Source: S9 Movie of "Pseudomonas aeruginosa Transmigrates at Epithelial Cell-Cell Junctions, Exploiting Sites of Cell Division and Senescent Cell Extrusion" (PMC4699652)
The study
The authors infect confluent layers of MDCK epithelial cells with the bacterium Pseudomonas aeruginosa (strain CHA) and film live how bacteria cross the layer and behave below it, comparing wild type with mutants lacking the flagellum, the type 4 pili or the type 3 secretion system.

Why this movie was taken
It follows ΔfliC bacteria, which have no flagellum, in the basal compartment (the space under the cells); a companion movie tracks wild type. Bacteria carry mCherry and are shown in white; the MDCK cells express EGFP, but no green channel is displayed. Spinning-disk confocal, single panel. Coloured circles joined by lines are trajectories of some bacteria, added with the MTrackJ plugin of ImageJ; the colours only separate tracks. Methods give one image every 30 s; the printed clock runs from 00:00:00 to 00:50:00 (read as h:min:s) and is not time since infection. The text places these recordings late, at about 7 h of infection. No scale bar.

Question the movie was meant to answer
How do bacteria without a flagellum move beneath the epithelial cell layer?

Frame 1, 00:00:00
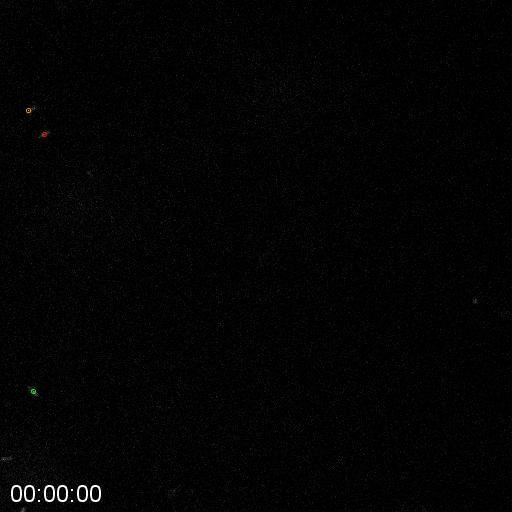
MDCK cells form a polarised sheet sealed by tight junctions, with a thin space between their basal membranes and the substrate. The bacteria filmed here are in that space, so they have already passed the barrier, at about 7 h of infection. *P. aeruginosa* normally swims with a single polar flagellum. On surfaces it can also twitch: type 4 pili extend, attach and retract, dragging the rod along in short pulls. On glass, twitching moves the cell body at up to about 0.3 µm/s (PMC11125545), far slower than swimming. ΔfliC bacteria lack flagellin and cannot build the filament, but should keep their pili and their type 3 secretion system, which injects toxins into host cells. The test is whether they can still travel under the cells, by twitching or carried passively by host cell movements, or stay where they arrived.

At this moment the compartment is sparsely colonised. mCherry marks only a handful of separate bacteria, two of the three tracked ones lying near each other and the third well apart. Diffuse patches of signal are probably bacteria outside the focal plane. The host cells are not displayed, so their borders and health cannot be judged. The tracks are still single points, so nothing can yet be said about movement.

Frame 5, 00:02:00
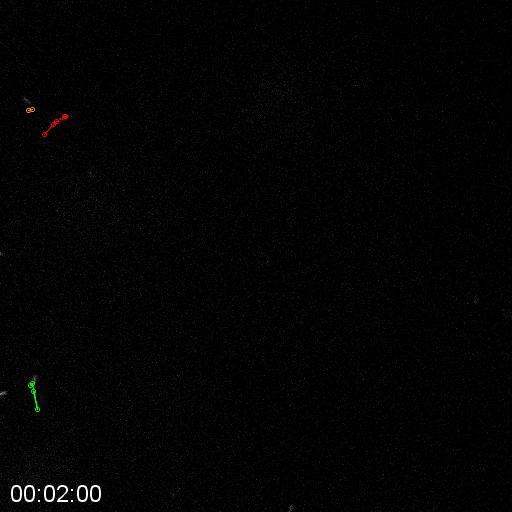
Flagellum-less bacteria are moving beneath the MDCK layer, in short, uneven displacements. One of the neighbouring pair advances roughly two body lengths in two minutes, keeping nearly the same heading: a longer step, a short one, another advance, then almost a stop. The distant bacterium shifts one way within 30 s, then comes back past its starting point and hardly moves afterwards. The third tracked bacterium barely changes position, though its rod appears to pivot.

This stop-and-go pattern fits twitching, in which pili extend, grip and retract at intervals. Reversal could come from pili switching to the opposite pole, known from other work in *P. aeruginosa*, but pili are not visible here. Two untracked bacteria stay put and close neighbours behave differently, which argues against a shared drift or flow. Local tugging by host cells, or loose attachment with passive jostling, remains possible, especially for the back-and-forth bacterium.

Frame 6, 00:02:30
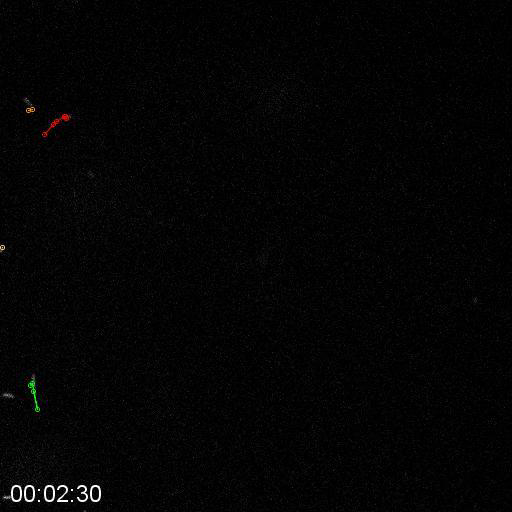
Movement under the MDCK layer is now shared out differently: the three bacteria tracked from the start have almost stopped, while others at the field margin move. The earlier traveller adds only a tiny step to its path. A previously untracked rod beside the distant bacterium advances by at least half a body length in 30 s, swings its long axis and comes fully into view. This shows that individual flagellum-less bacteria can move after a pause, so an immobile bacterium is not necessarily anchored for good.

An advance combined with a pivot fits pili pulling off-axis, or one attachment releasing while another holds, as known from twitching on other surfaces. The neighbour stays still, which again argues against shared flow, though a local push from the host membrane remains possible. A fourth track begins at the margin after a slight shift, and another rod appears near a corner. It could have crawled in or risen into focus, so it is not evidence of division.

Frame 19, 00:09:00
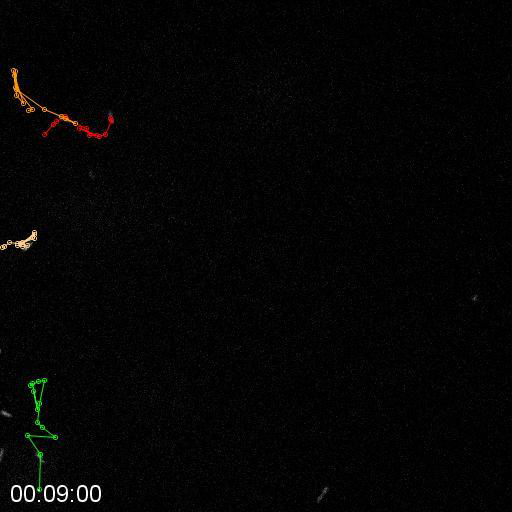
Bacteria without flagella now cover real ground beneath the MDCK layer, each in its own direction, which makes active twitching the likelier explanation. The distant bacterium, earlier a candidate for passive jostling, returns along its first path, zigzags and by 00:08:30 is about nine body lengths away; its longest step reaches roughly three body lengths in 30 s. The first traveller restarts after its pause, backs up briefly, then advances, turns sharply and stops. Its neighbour shuttles over a short arc for minutes before leaving in longer steps, and the bacterium that entered at the margin advances and then shuttles locally.

Repeated reversals along one line fit pili alternating between poles, while sharp turns fit uneven release of attachments; neither is visible. Two untracked rods remain in place, further weakening drift or flow. The neighbour joins a stretch already used by the first traveller, perhaps following a deposited trail or host-shaped gap, or by coincidence. Local host pushing is not excluded; a pilus mutant would be the decisive comparison.

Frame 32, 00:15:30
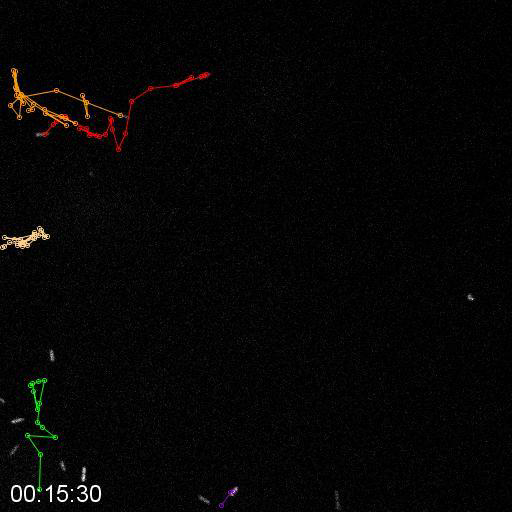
Bacteria without flagella are now crossing long stretches beneath the MDCK layer, alternating bursts of travel with local searching. The first traveller leaves its pause by backing off, then reverses and takes steps of up to nearly three body lengths per 30 s, before slowing into short back-and-forth moves. Its neighbour retraces its own path, probes around its starting area, then departs in similarly long steps, the longest about three body lengths, and shuttles partway. The bacterium from the margin ends back there.

Such bursts and reversals fit pili pulling from alternating poles. If a rod is about 3 µm long, these steps reach roughly 15 to 20 µm/min, close to the 0.3 µm/s measured for twitching cell bodies on glass and below the 0.5 to 1 µm/s reported for free pilus movement (PMC11125545). A motor slowed by dragging the cell would suffice. The rod far from the group mostly pivots in place while others run, so the field is not moving as a whole.

More mCherry rods now occupy the region of the distant bacterium's ended track, and a newly tracked one enters from the margin. Immigration or refocusing could explain the local increase; no division is visible.

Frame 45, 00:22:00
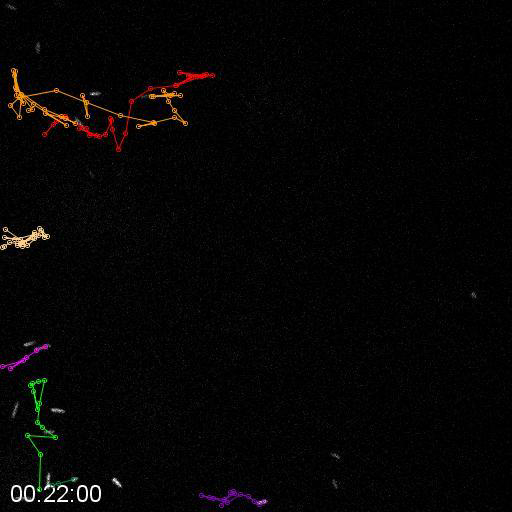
Bacteria without flagella keep exploring beneath the MDCK layer by alternating runs with local shuttling, each on its own schedule. The first traveller lingers for over five minutes, then backs up about two body lengths along its own path. Its neighbour runs forward, turns sharply, and shuttles along a line close beside that path. A newcomer hovers at the margin before a nearly straight advance of several body lengths, while the one that entered earlier retreats past its entry path, then reverses. The isolated rod stays put, again against a common flow.

Reversals along the cell axis still fit pili pulling from alternate poles, although host-cell tugging remains possible.

The basal population may also be growing. An unusually long rod near the margin is replaced by two shorter ones, and an end-to-end pair elsewhere gives way to separated rods. Division is plausible, but touching neighbours, arrivals or refocusing could look the same. The shuttling bacterium at the other margin gains no further track points, probably having left the field.

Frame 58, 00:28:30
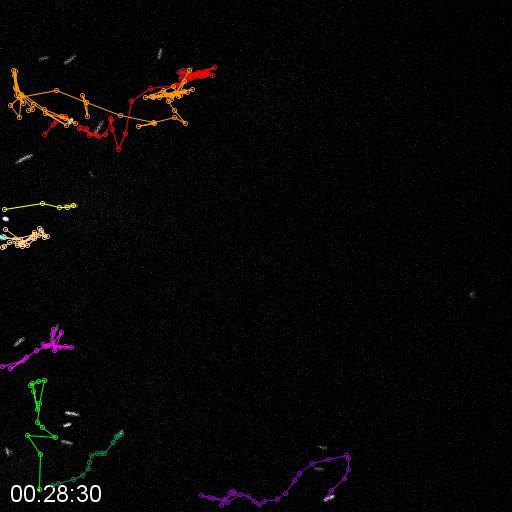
Bacteria without flagella can also hold a course beneath the MDCK layer, which strengthens the case for active twitching. The bacterium that had been reversing near the margin now follows a smooth arc of roughly nine body lengths, then swings its axis and turns back along a new heading. Another crawls obliquely in small, regular steps, without backing up. Pili pulling repeatedly from one leading pole would give such persistence. Random tugging by host cells explains it less well, although the arc could follow an undisplayed host cell border.

Others keep searching locally. The first traveller shuttles along one line, and its neighbour does the same before moving into that zone. The straight advance of an earlier newcomer ends in short excursions along a second axis, as if its pulling direction had changed.

A new arrival covers about three body lengths in its first 30 s, then slows. Some untracked bacteria look compact and bright in frame after frame. They could be tilted or upright, a posture known in piliated *P. aeruginosa*, or simply short rods.

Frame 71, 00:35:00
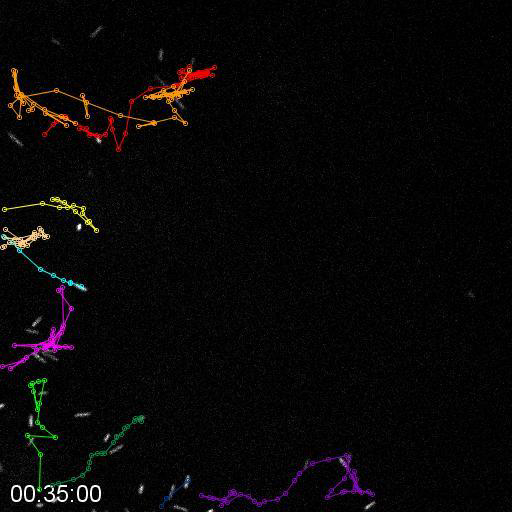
Bacteria without flagella now move beneath the MDCK layer both as ordinary rods and as persistently compact, bright bodies. Two such bodies relocate over several minutes. One follows the yet earlier path of a recent margin arrival for about four body lengths, then leaves it sideways. The other creeps along part of the first traveller's old track. They may be strongly tilted rods, since upright "walking" on pili is known in flagellum-less *P. aeruginosa* (PMC11125545), or short rods lying flat. The one that leaves the path is slightly longer than wide, which favours a tilted or short rod over a fully upright one. Reuse of paths fits deposited trails or gaps between host cells.

Ordinary rods keep alternating runs and returns. One leaves the margin with its axis along its course, slows and nearly stalls. Another comes close to it, then retraces its route to its local hub. The arc-maker shuttles near its turning point, and the slow crawler halts.

More rods gather among the margin-side tracks, where a side-by-side group disperses. Division or immigration could explain this, while the isolated rod still barely moves.

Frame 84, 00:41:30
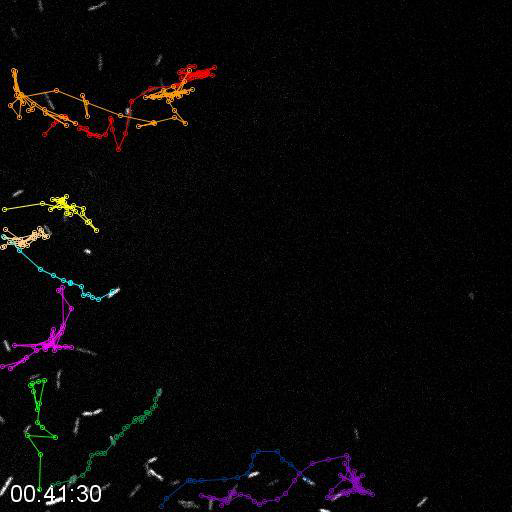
Bacteria without flagella are still exploring beneath the MDCK layer, and stalled ones can restart on a new heading. The newest arrival covers roughly ten body lengths, running nearly straight, turning sharply twice and crossing obliquely the arc-maker's old track. It ignores that path, so trails or gaps between host cells, if they guide bacteria, do not confine them. The nearly stalled rod swings its axis, creeps along a second heading, then pivots again and takes a longer step. This sequence fits pili losing one grip and pulling from another. The halted slow crawler resumes its small, forward steps, while others shuttle locally.

One compact, bright body stays compact as it creeps a body length or two. It keeps nearly the same length, about half that of ordinary rods, and is about one and a half times as long as wide while its axis swings. A short rod lying flat explains such constancy more simply than an upright one, although a fixed steep tilt is possible.

Rods keep accumulating near the margin. One unusually long rod looks kinked into two segments, probably a dividing cell, though touching neighbours would look similar. The isolated rod barely moves, so the field itself is not drifting.

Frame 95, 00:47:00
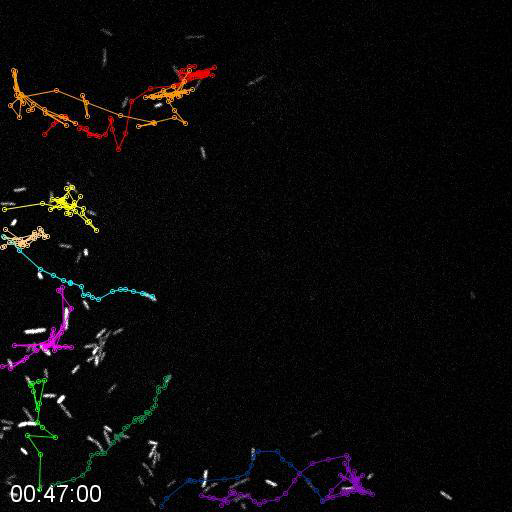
Bacteria without flagella are now arriving beneath this part of the MDCK layer in numbers. Between the margin and the slow crawler's path, visible rods rise roughly two- to threefold in under six minutes, and several pack into loose groups, some side by side. Division alone is too slow for this (*P. aeruginosa* doubles in about half an hour or more), so most of the increase is probably immigration from a denser region beyond the margin, with some rods perhaps rising into focus. Nearby rods meet end to end, then separate within minutes, showing how contact can mimic division. Pili may help rods cling together, or a widening gap under damaged host cells may admit them, but neither is visible.

The influx is not a common flow: neighbouring rods point and move in different directions, and the isolated rod still barely moves. The formerly stalled rod barely moves at first, then follows a smooth arc for about three body lengths, axis along its course, as expected for pulling from one leading pole. The slow crawler keeps inching forward.

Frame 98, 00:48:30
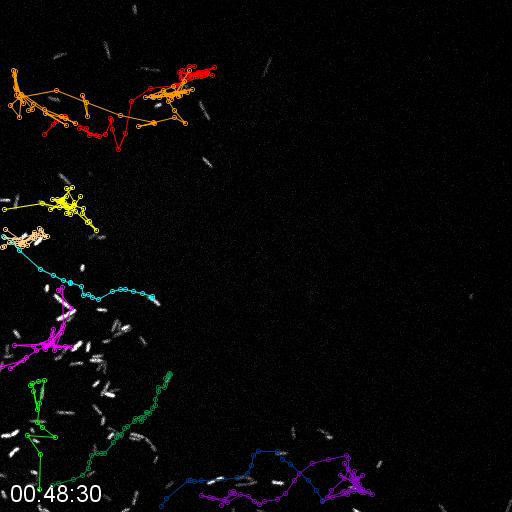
Bacteria without flagella are now moving in shifting company beneath the MDCK layer, with contacts that form and dissolve within a minute or so. One loose group tightens into side-by-side rods, stretches into a file, then breaks into small clusters and singles. Another, nearer the margin, passes from parallel rods into a curved end-to-end file. Two long rods also converge until their ends touch and stay in a V. Such rafts and files are known from twitching *P. aeruginosa*, where pili and body contacts align neighbours. The curve could instead follow a host cell edge, which is not displayed.

An untracked rod rounds a bend in the newest arrival's old path, turning its axis with it. That again suggests a deposited trail or a host-shaped gap, though one passage could be chance.

Motility remains individual: the arc-following rod now pivots slightly and almost stops, the slow crawler adds only a tiny step, and the isolated rod barely moves. Rods rearrange in many directions, so a common flow is still unlikely.

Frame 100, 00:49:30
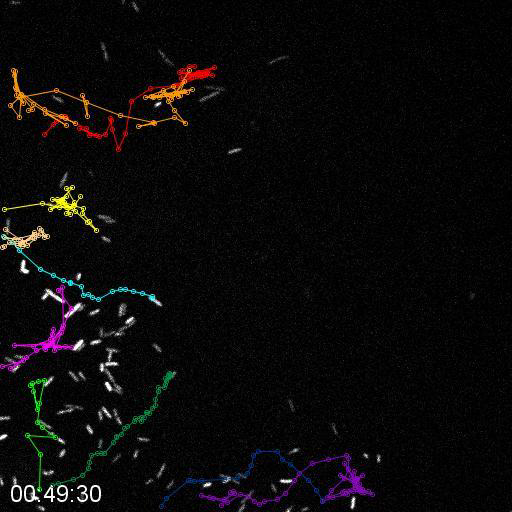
Bacteria without flagella are still reshuffling contacts beneath the MDCK layer, and rods leave their groups as readily as they form them. The curved file near the margin breaks up within 30 s, leaving rods with unlike headings, so it was a passing alignment rather than a stable chain. If a host edge shaped it, that edge did not hold the rods. In the V, one long rod meets a compact neighbour at its other end, then parts from its first partner. Pili gripping and releasing neighbours or substrate could explain such exchanges.

Ahead of the crowded area, an untracked rod first pivots almost in place, then advances about two body lengths along its new axis within 30 s. This turn-then-pull sequence again fits twitching. The arc-follower and slow crawler barely move, so no common flow carries the population.

Rod numbers near the margin no longer rise sharply, and the far side of the field stays nearly empty, as expected if colonisation spreads from the margin by crawling.

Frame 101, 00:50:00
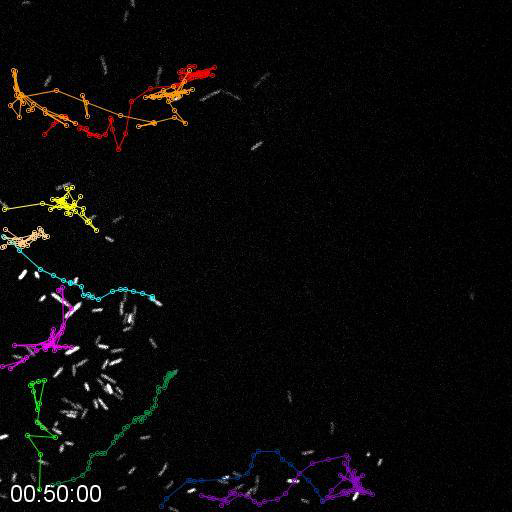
Bacteria without flagella end the movie still crawling individually beneath the MDCK layer while swapping neighbours. The long rod of the V slides less than half a body length along its axis, parts from its compact neighbour and touches its first partner again. An L-shaped pair near the margin separates, while other rods regroup into loose side-by-side clusters. Far from the crowd, two flank-to-flank rods become an end-to-end chevron, as if one had slid past the other. An untracked rod ahead of the group advances more than a body length and swings its axis. The arc-follower, slow crawler and isolated rod hardly move, so flow still cannot explain the motion.

Over 50 minutes, these bacteria clearly travel without a flagellum, in bursts, reversals and pivots that fit twitching. Type 4 pili are probably the motor, but the movie does not show them. Proof needs the pilus mutant, and only the wild-type companion can show what the flagellum adds.

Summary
*P. aeruginosa* without a flagellum cannot swim, yet these bacteria travel under the MDCK layer by crawling. At 00:00:00 only a few mCherry rods are present. By 00:09:00 tracked bacteria advance, reverse and pivot independently, the longest steps reaching about three body lengths per 30 s. Between 00:15:30 and 00:28:30, runs alternate with minutes of local shuttling. One bacterium follows a smooth arc of about nine body lengths, and another creeps steadily forward. From 00:35:00, some compact bodies, short or tilted rods, also relocate. Visible rods increase throughout, and between 00:41:30 and 00:47:00 they rise two- to threefold near one margin, probably mainly by arrival. Until 00:50:00 they form and dissolve pairs, files and loose clusters, while the far side stays nearly empty.

The likely motor is type 4 pili, which extend, grip and retract. Pulling from one pole would give persistent runs, switching poles would give reversals, and uneven release would give pivots. Pili and host cells are not displayed, so this mechanism is inferred. Other work supports it: inside corneal epithelial cells, flagellin mutants spread much as wild type does, while mutants without working pili appear stationary (PMC6703432).

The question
Beneath the layer, bacteria without a flagellum crawl in short, discontinuous steps, with reversals, turns and pauses, and some cover ten body lengths or more. The movie shows this clearly: tracks at 00:09:00 and 00:28:30 record independent routes, and those at 00:47:00 and 00:50:00 show long paths beside tangled local ones. Bacteria head in different directions at the same moment, and isolated rods stay almost in place throughout, so neither a common flow nor drift of the field explains the motion. The mechanism is only partly answered. The steps, about 15 to 20 µm/min at most for a 3 µm rod, are in the range of twitching (PMC11125545), but pili are invisible and host tugging is not excluded. Only some bacteria were tracked, and 30 s sampling would miss faster movements. In the companion movie, wild-type bacteria also spread from one margin, in files around rounded, cell-sized empty areas, with smoother tracks and less shuttling. That infection is denser and sampled differently, so the contrast cannot be assigned to the flagellum. The pilus mutant is needed.

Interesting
1. Bacteria accumulate steeply near one margin between 00:41:30 and 00:47:00, on top of a slower rise throughout. This is too fast for division, so a nearby reservoir may be spreading, as the wild type does in its companion movie, or a gap may be opening under damaged host cells. I am fairly sure division is not the main cause, and unsure of the source. Test: film a wider field in depth, with EGFP displayed and a dye that enters damaged cells.

2. Crawling styles differ: some bacteria shuttle around hubs, while one advances in small steps with little backtracking for over 20 minutes, with a long pause. Cells may differ in pole switching, or meet different surfaces. The contrast is clear in these few tracks, the cause unknown. Test: label pili, image every second and compare pole-switching mutants under cells and on bare substrate.

3. Compact, bright bodies persist and creep. One followed for over 15 minutes stays about half the length of ordinary rods, is never round and lengthens slightly, so I favour a short, perhaps newly divided rod over an upright walker. Moderate confidence, since a fixed tilt would look similar. Test: fast three-dimensional imaging of flagellum-less bacteria with and without pili.

